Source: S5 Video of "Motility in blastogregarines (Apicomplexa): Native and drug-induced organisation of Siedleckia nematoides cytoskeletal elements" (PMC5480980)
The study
The authors examine movement and the cytoskeleton in Siedleckia nematoides, a single-celled apicomplexan parasite of the gut of the marine polychaete worm Scoloplos cf. armiger. They film living parasites in seawater or in drugs that act on actin or microtubules.

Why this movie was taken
It belongs to the drug series. Small pieces of host intestine with parasites attached were placed in a drop on a cavity slide. Here the drug is colchicine, which disrupts microtubules, at 100 mM in filtered seawater; the parasites had been in it for 15 minutes. Controls were filmed separately. This is grey-scale transmitted light microscopy with no fluorescent marker. Parasites attach to the host gut lining by their front (apical) end, so the free end is the rear. There is a single panel, but the first and last frames show different fields, so the file may join more than one clip. No clock or scale bar is visible in these frames, and the frame interval is not stated.

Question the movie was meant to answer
How, if at all, do attached parasites move after 15 minutes in 100 mM colchicine, and which parts of the body move?

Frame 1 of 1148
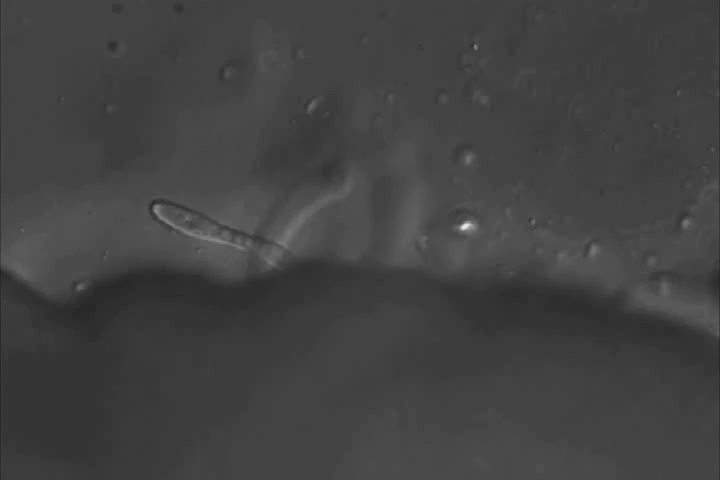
Siedleckia is anchored in the worm's gut lining by its apical end, leaving the rest of its single-celled body free to swing in the surrounding seawater. One parasite is in focus, leaning out from the dark edge of host tissue. It narrows toward its attachment and ends in a broad, rounded rear. Blurred, elongated shapes beside it, one clearly curved, are probably other attached parasites at different depths.

From other work, untreated blastogregarines bend and swing actively while attached. Their cell cortex carries a three-layered pellicle with longitudinal microtubules beneath it, and actin is also present. Those microtubules could give the body stiffness, generate or transmit bending forces, or both. Colchicine binds tubulin and blocks polymerisation, but stable subpellicular microtubules in apicomplexans often resist it, which may be why the dose is so high. The experiment tests whether bending survives and where along the body it occurs.

After 15 minutes in drug, the focused cell remains elongated, almost straight and smooth-edged, so it has not visibly collapsed or swollen. Rounded bodies crowd its narrower front half; they could be nuclei or storage inclusions, and nothing here distinguishes them. A single frame cannot show whether this straight posture is paralysis, rest or one moment in a swing.

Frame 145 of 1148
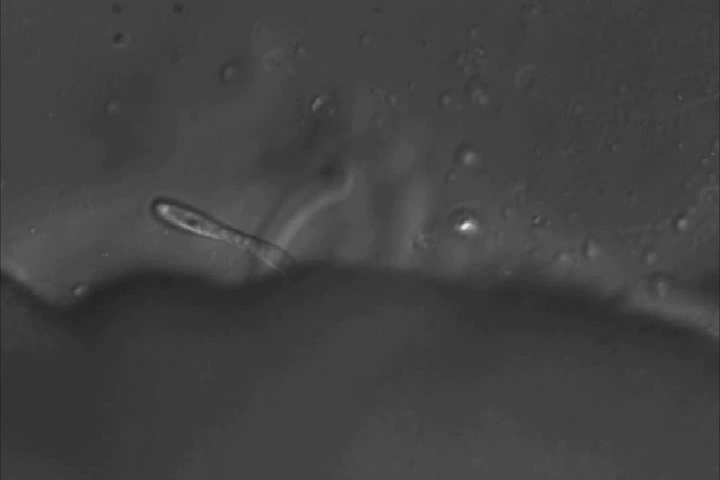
The attached parasite still moves clearly in colchicine: it swings as a nearly straight rod about its anchored front end. Its thick rear first sinks to a low pose near frame 15, then lifts through about 25 degrees to a peak near frame 59. It falls back to a middle pose by about 75, holds there for some fifty frames, and dips again near 141.

The blurred parasite beyond it swings too, and widely: it leans away around frame 40, tilts back toward the curved neighbour by about 115, then starts away again. The two cells do not move together and debris barely shifts, so bulk flow is unlikely to carry them. The curved neighbour holds its pose.

This rules out complete paralysis. With no travelling bend along the free body, the flexing is probably concentrated near the attachment and driven by each parasite's own cortex. Drug-resistant microtubules could keep the shaft stiff, with actin contributing force, but neither is shown here.

A dark spot becomes distinct in the rear half at frames 49, 121 and 145, fitting either a roll about the long axis or a change in depth.

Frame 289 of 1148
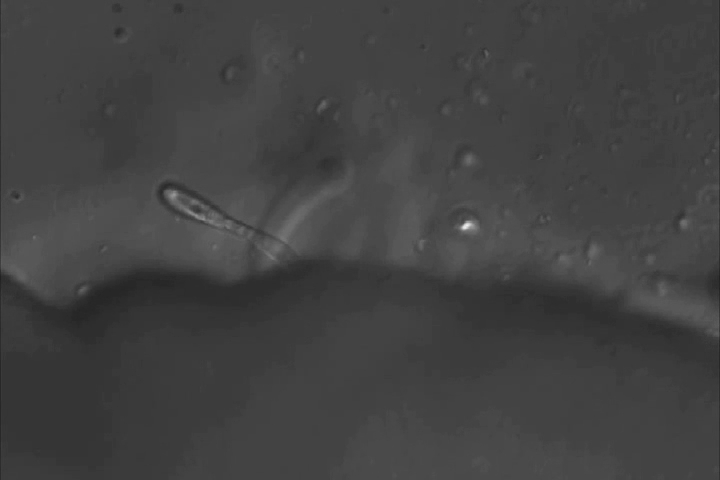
The parasite keeps swinging in colchicine, repeatedly reversing direction, so whatever drives it still works after 15 minutes. Its rear lifts until about frame 175, sinks to its lowest pose near 217 to 225, rises to its highest near 267, and is descending again at 289. The thick rear changes angle by roughly 24 degrees.

The bending now looks centred in the narrow front part of the cell. The segment entering the gut changes slope much less than the thick rear: the body arches gently toward the host at 217 and is nearly straight at 265. That favours active flexing by the parasite's own cortex, as the gut edge stays almost still.

The distant blurred parasite makes its own slower swing, leaning farthest away near frame 190 and back toward the curved neighbour by about 275, out of step with the first cell. The curved neighbour's free half drifts slowly by a few degrees toward the first parasite. Three cells moving at three paces argue strongly against shared flow.

Surviving microtubules, actin-based force or both could explain this. The dark spot stays visible and travels with the rear half, so it is probably an internal body, and these frames do not support a continuous roll.

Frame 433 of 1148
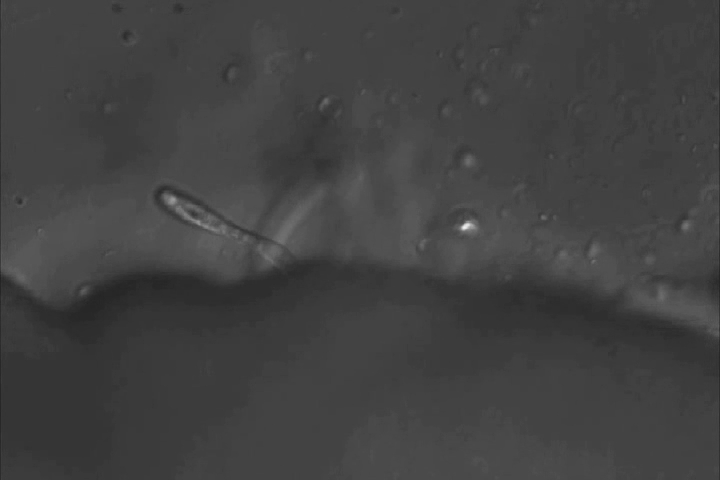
The parasite swings more widely than before in colchicine, so its drive shows no sign of fading. Its rear holds a middle pose until about frame 310, lifts to its highest pose near 347, then sweeps down to its lowest near 404 and has recovered about half that drop by 433. The thick rear turns through roughly 35 degrees, with pauses and unequal strokes rather than a regular beat. The body stays nearly straight at the top and bends most in the front part near the attachment when low.

Around the lowest pose the rear half looks thinner, while the dark internal spot stays visible but lies closer to the edge facing away from the gut. The cell probably rocks briefly about its long axis, showing a narrower profile, though tilting in depth could contribute; this suggests a little twisting, but not continuous rotation.

The distant parasite swings out near 335 and back across the curved neighbour's free end by about 430. The curved neighbour's free half leans slowly toward the first parasite until about 385, then starts back. Its free end looks straighter at 433, but the distant cell's blurred outline overlaps it there, so that is not a secure change of shape. Surviving microtubules, actin or both remain possible drivers.

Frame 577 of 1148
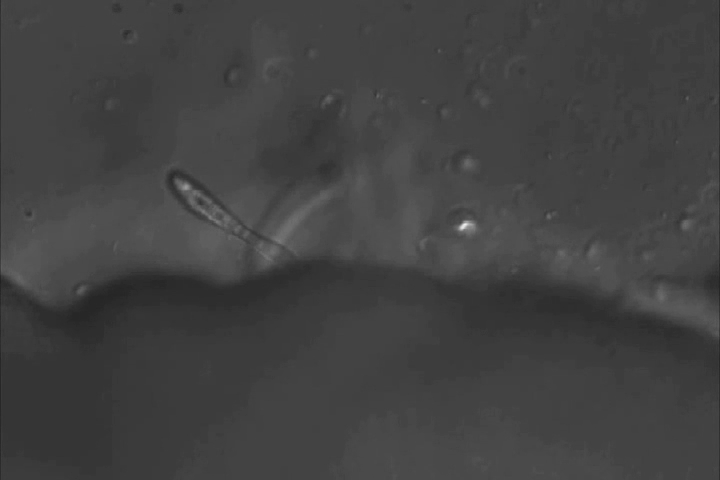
The parasite bends in both directions under colchicine, so its return strokes may be driven too rather than being only elastic recoil. Its rear lifts until about frame 452, drops by 485, creeps up a little around 520, then rises faster to 577, the thick rear turning through about 18 degrees. When low, the body arches gently toward the host. At 577 the thick rear lies steeper than the attached front segment, a slight bend the opposite way. Tilt in depth could exaggerate this, but flexing is still strongest in the narrow front half and no wave travels to the rear.

The distant blurred parasite keeps its own rhythm: it leans toward the curved neighbour until about 460, away from it near 515, and is back by 577. Its extreme leans away have come about 150 frames apart, near 40, 190, 335 and 515, so it repeats a slow sway. The curved neighbour's free end looks hooked from about 505 to 553, when the distant cell is not in front of it, so the hook may be a standing shape that overlap sometimes hides rather than a new bend.

Alternating shortening of opposite sides of the cortex would fit, probably with some microtubules persisting; whether actin or microtubules supply the force is still unresolved. The dark internal body stays in the rear half, giving no support for continuous rotation.

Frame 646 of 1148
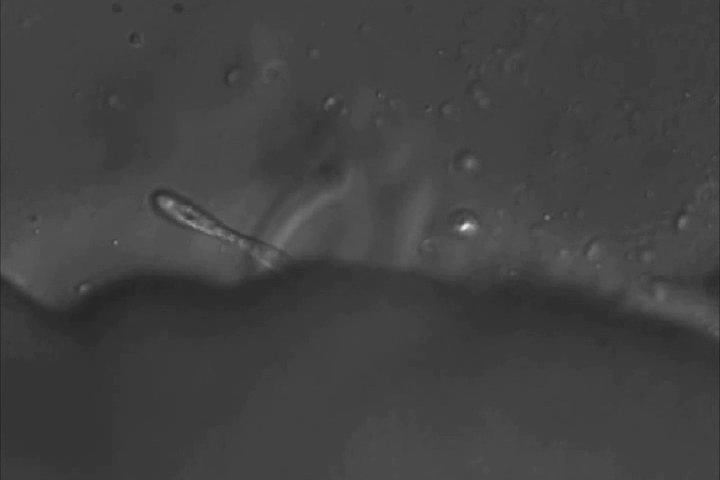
The parasite runs a full reversal of its bend, which strengthens the case for bending that can be driven both ways under colchicine. After holding its raised pose to about frame 589, it straightens near 600 and sweeps down to its lowest point at 623, the thick rear turning through a little over 20 degrees. It then recovers a little by 635 and faster to 646, regaining almost half the drop.

At 623 the thick rear lies almost flat while the front segment still slopes steeply into the gut, so the hinge is again in the narrow front part. Body length hardly changes, which fits shortening along one side of the cortex better than contraction of the whole cell. Elastic recoil could still contribute to the recovery.

The distant parasite, tilted over the curved neighbour's free end until about 610, swings away again by 635 to 646. At least two of these cells are therefore still moving rhythmically, each at its own pace. The curved neighbour's hooked free end reappears as the distant cell clears it, so a fresh bend there is not shown. The force source remains unresolved.

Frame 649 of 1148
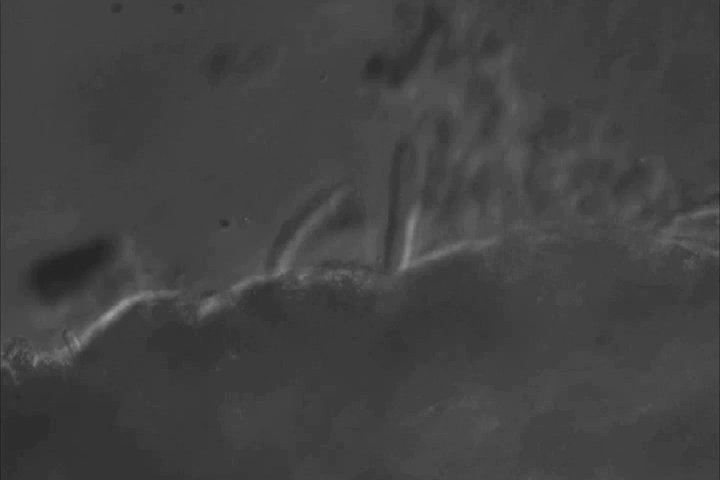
The recording breaks between frames 646 and 647, so the parasite's swing is cut off mid-recovery, and its disappearance is neither detachment nor collapse. The view now lies at another focal depth or in another field. Two attached parasites stand where the blurred neighbours stood and in similar poses, so they are probably the same cells brought closer to focus, although the changed outline of the gut edge leaves this open.

One parasite arches along its free body, and the other stands upright and almost straight with a rounded rear. Both keep an elongated form and their hold on the gut, so colchicine has not visibly softened them into collapse. That fits drug-resistant subpellicular microtubules, but a stiff pellicle alone could also hold the shape. Neither cell shifts over frames 647 to 649, too short a span to distinguish rest from paralysis. Whether the arch is an active bend or a fixed posture must be judged from its later movement.

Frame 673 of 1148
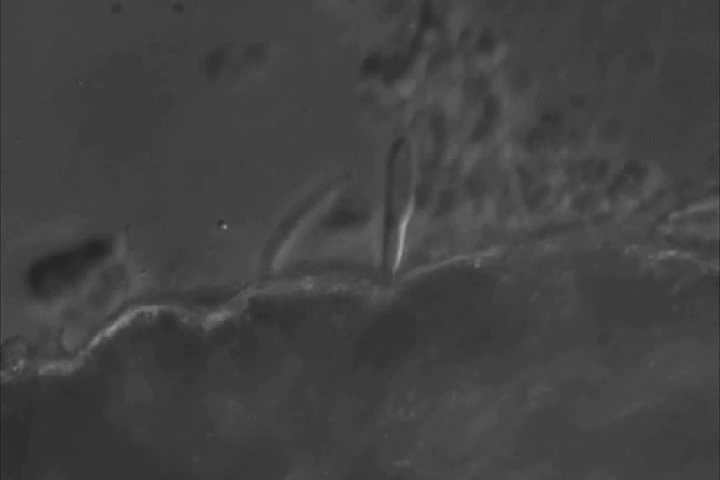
Neither attached parasite bends clearly over this interval. The arched one keeps its curve and the upright one stays erect, both still anchored in the gut lining. Most of the change comes from refocusing, since the host edge, small particles and both cells alter their outlines together, so the small displacement at their bases should not be read as movement.

The sharper view shows the upright cell's anatomy better: its front half narrows toward the attachment, while the rear stays broader and rounded, as in the first parasite. Its near-straight shaft shows no collapse in colchicine, which fits a stiff pellicle, with or without surviving microtubules.

The first parasite also paused for about this long between strokes, so stillness here fits rest as well as paralysis. The unchanged arch could be a held bend or a fixed posture. A small rounded outline emerging beside the gut farther along might be another parasite or host material, and its appearance is probably a focus effect.

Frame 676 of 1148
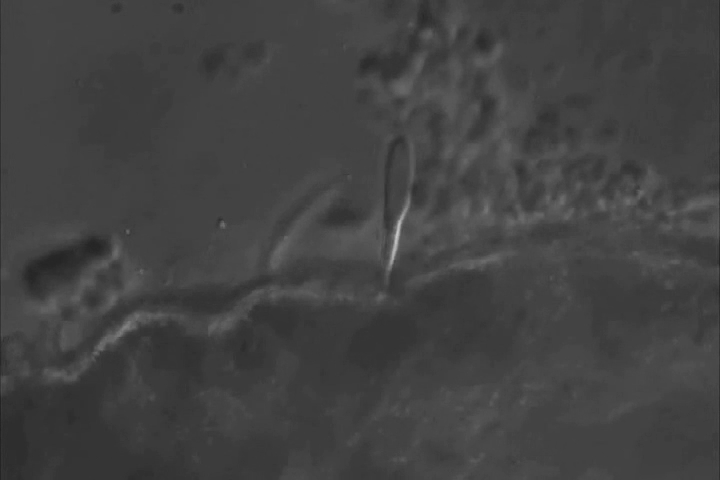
Neither parasite moves detectably over these three frames. The upright cell's rounded rear stays in place and the arched cell keeps its curve, while the gut edge and nearby particles change outline together, so a further focus shift explains most of the difference. This is too brief to tell rest from paralysis.

The new focal plane resolves the upright cell's front better: it tapers into a slender neck that meets the gut at a narrow point, set at a slight angle to the thick rear. My earlier "near-straight shaft" should therefore be limited to the rear half. A slender front would bend more easily than the thick rear, which probably helps explain why the first parasite hinged there, though the slight angle here could be resting shape rather than active flexing. The neck and its attachment remain intact in colchicine, but this does not show whether microtubules survive inside.

The rounded outline farther along the gut fades again, as expected of a focus effect.

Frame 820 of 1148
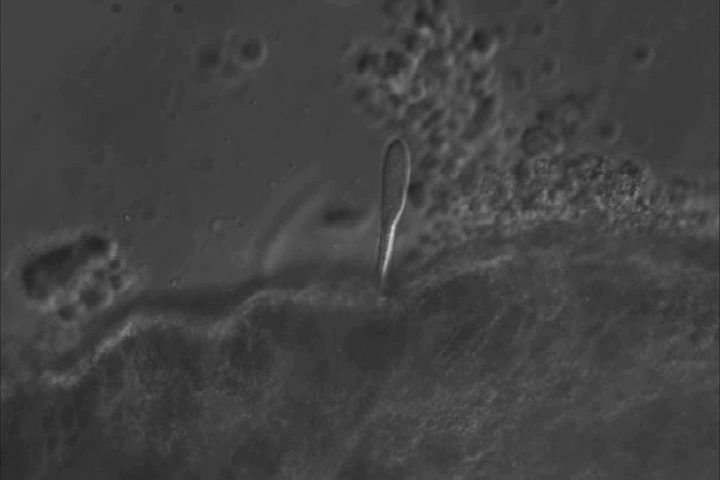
The upright parasite is almost motionless, but not completely. Between about frames 741 and 760 its free body leans slightly toward the arched neighbour, by one to one and a half degrees. It begins to return by 765 and is upright again by about 820, while suspended debris and the gut stay put. The rear moves most and the attachment hardly at all, so this is a faint to-and-fro sway. It could be a weak remnant of the swing seen in the first clip, or a passive nudge.

Otherwise this stillness outlasts the first parasite's pauses and the distant parasite's whole cycle, so "fits rest" in my earlier note now needs more weight given to drug-induced immobility. A long rest, a failing cell or a different frame rate in this clip remain possible. If this is the distant parasite, it was sweeping widely at that point, so permanent paralysis is not shown; the order in which the clips were filmed is unknown.

The host surface itself creeps slowly toward the arched neighbour's side, carrying both parasites, while debris in the water stays fixed. The sharper focus shows a marked taper: a one-sided shoulder leads into a front less than half as wide as the rear, which keeps the same form through the sway and so is resting shape. The smooth outline and firm attachment persist, so whatever limits movement here has not removed the cortical support that keeps the cell upright.

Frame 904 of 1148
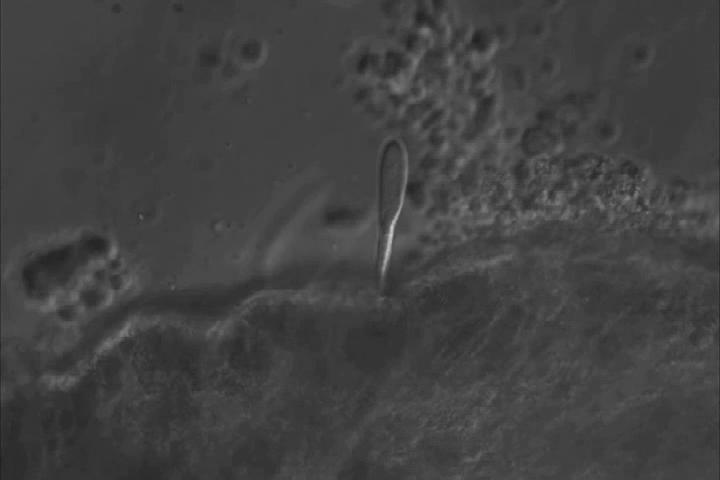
The upright parasite makes no stroke; it is carried a little by the host tissue and leans by less than one degree. The gut surface keeps creeping slowly toward the arched neighbour's side while settled debris stays fixed, and the parasite's attachment and front travel with it. Its rear moves slightly farther than its front in the same direction, leaving a small true lean, with the shoulder between them unchanged.

The creep of the gut fragment is probably settling or slow relaxation of the excised tissue, or weak muscle shortening; nothing here tells these apart. It means that part of the cell's displacement is not its own movement. The remaining lean could be weak residual flexing by the parasite's cortex or passive yielding at its base. The first parasite swept through over 20 degrees in far fewer frames, so activity clearly differs between the recorded sequences, whether through the drug, the cell's state or a different frame rate. The arched neighbour keeps its curve.

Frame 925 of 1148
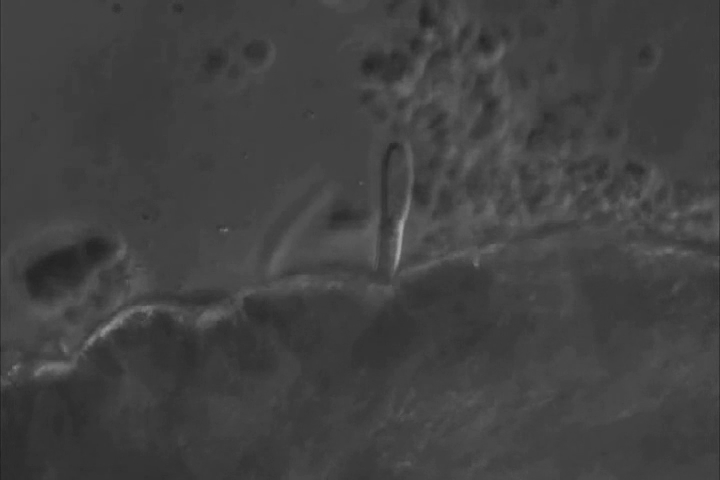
Neither parasite bends detectably over this interval. The upright cell's tip and base shift sideways by similar small amounts, as do nearby particles, while the gut surface sharpens, so a focus change with slight image displacement explains the difference. Its slight lean neither grows nor reverses, so it adds no evidence of an active stroke.

At this focal plane the upright cell's front half looks broader, but its edges are blurred here and were sharper before, so the broad outline is an effect of depth rather than of the cell widening. The marked taper seen at better focus stands. A slender front therefore remains a plausible reason for the first parasite's hinge near its attachment, although local differences in cortical stiffness or force could matter as much and neither is visible here.

The arched neighbour keeps its curve. Both cells thus hold their shape and attachment in colchicine without visible movement, which fits a supportive pellicle but still leaves drug-induced immobility and rest unresolved.

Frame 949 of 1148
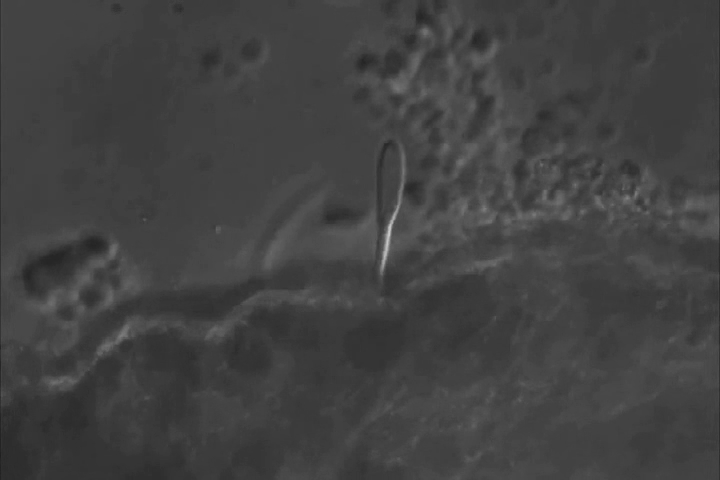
Neither parasite bends detectably here. The upright cell keeps its tilt to within about a degree, and its rear tip and attachment shift sideways together with nearby suspended particles, so no active stroke is visible. The host gut edge seems to draw back between frames 937 and 949, but debris and granules sharpen or fade at the same time, so refocusing explains this better than gut contraction.

As focus returns, the upright cell's front again shows as a slender segment running from a one-sided shoulder to a narrow attachment, less than half as wide as the rear. Its form is the same as before the refocus, so the cell has kept its shape. This slender front again offers a plausible reason for the first parasite's hinge, since a thinner part of the pellicle should bend more easily.

The arched neighbour keeps its curve, though blurred. The anchored, uncollapsed shape still fits a supportive pellicle, whether or not microtubules survive, and the continuing stillness does not separate drug-induced immobility from rest.

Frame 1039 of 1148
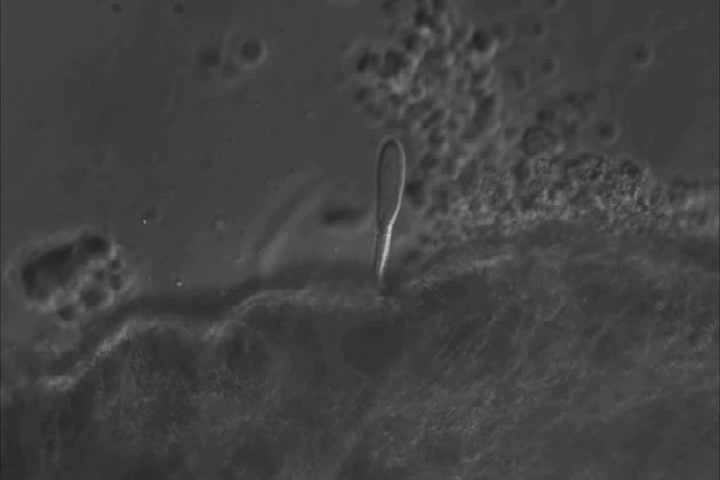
The upright parasite makes no stroke through frame 1039: its rear tip, one-sided shoulder and attachment keep almost the same relation to one another. Its rear drifts very slightly toward the arched neighbour until about 1020 and back again by 1037, a change of well under a degree, too small to count as bending. The small apparent lengthening at the tip comes with sharper debris and gut granules, so it is better explained by refocusing than by the cell extending. The host surface continues its slow creep, less than before, while debris stays nearly fixed. The arched neighbour keeps its curve, though blur could hide small movements.

The near-stillness in this part of the recording now far outlasts the first parasite's pauses in frame count, making a brief rest between strokes less likely. Drug-induced immobility, a long-inactive cell or a different frame rate all remain possible. The smooth, unswollen body shows that shape is maintained without visible bending, probably by the pellicle, whether or not microtubules survive beneath it.

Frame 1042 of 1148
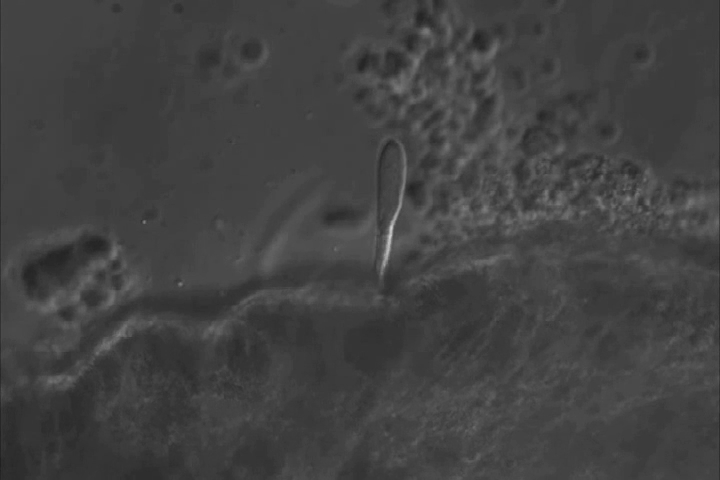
The upright parasite does not move over these three frames: its rounded rear, one-sided shoulder and attachment in the gut lining keep the same positions relative to one another, and the arched neighbour holds its curve. The host surface also stays in place, with only its fine texture changing between frames, which is image compression rather than any activity of the gut cells.

An interval this short adds almost nothing to the long stillness already seen, and it cannot separate drug-induced immobility from an inactive cell. It shows only that the anchored, smooth-edged shape persists in colchicine without visible bending, still most simply explained by a supportive pellicle, with or without surviving microtubules beneath it.

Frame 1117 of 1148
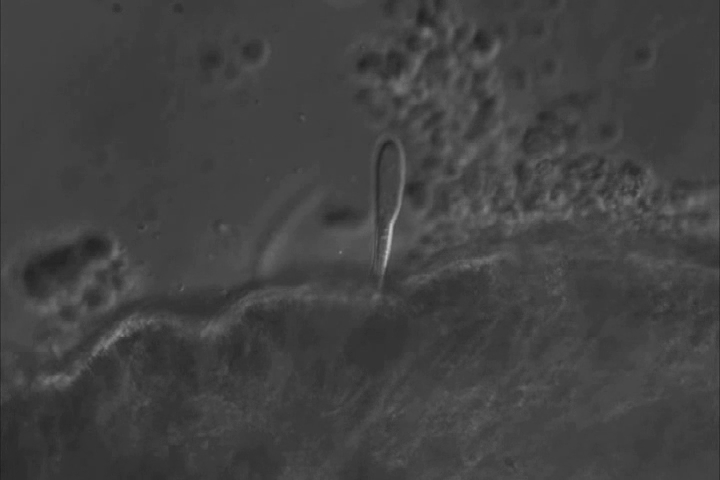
Neither parasite bends or strokes over this interval. The upright cell's rear, one-sided shoulder and attachment shift sideways together by only a trace as debris and the gut surface sharpen, so refocusing explains the change better than a pivot at the base. Its slight lean therefore still looks like a settled posture, and the arched neighbour, though blurred, keeps its curve.

The new focal plane shows a few faint transverse marks in the upright cell's front half. They could be internal bodies, such as nuclei or inclusions, or shallow folds in the pellicle. Folds would suggest compression along that side, but the marks come with the focus change and the body does not bend, so they are not evidence of contraction.

The cell stays anchored and unswollen in colchicine, so loss of visible movement here is not accompanied by loss of shape. That still fits support from the pellicle, with or without surviving microtubules, and leaves drug-induced immobility and prior inactivity unresolved.

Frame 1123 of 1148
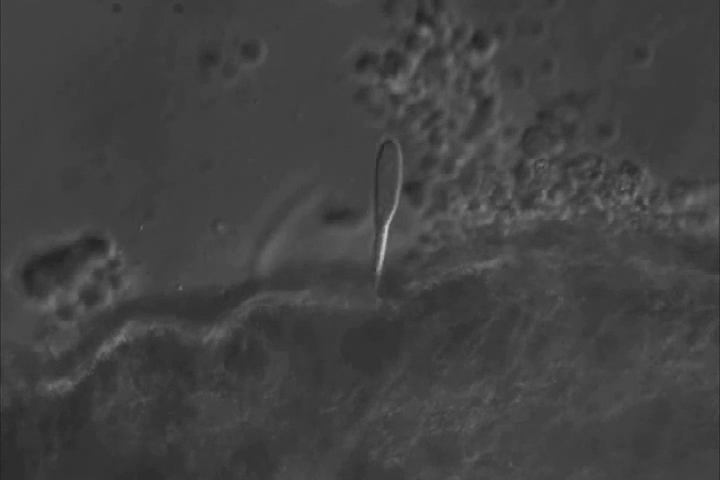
Neither parasite moves over these six frames. The upright cell keeps its rear tip, one-sided shoulder and attachment in the same relation, and the arched neighbour holds its curve. The upright cell's rear looks slightly slimmer by frame 1123, but suspended particles and the gut surface change sharpness at the same moment, so a focus shift explains this better than the cell thinning or rolling about its long axis.

The faint transverse marks in its front half fade with that shift, while the front keeps its length and angle. Folds from active shortening should have come with some bending, so this further weakens contraction as their cause. Small internal bodies or fine surface relief lying at one depth remain possible.

The interval is too short to add to the case for drug-induced immobility over prior inactivity; it shows only that shape and anchorage persist in colchicine.

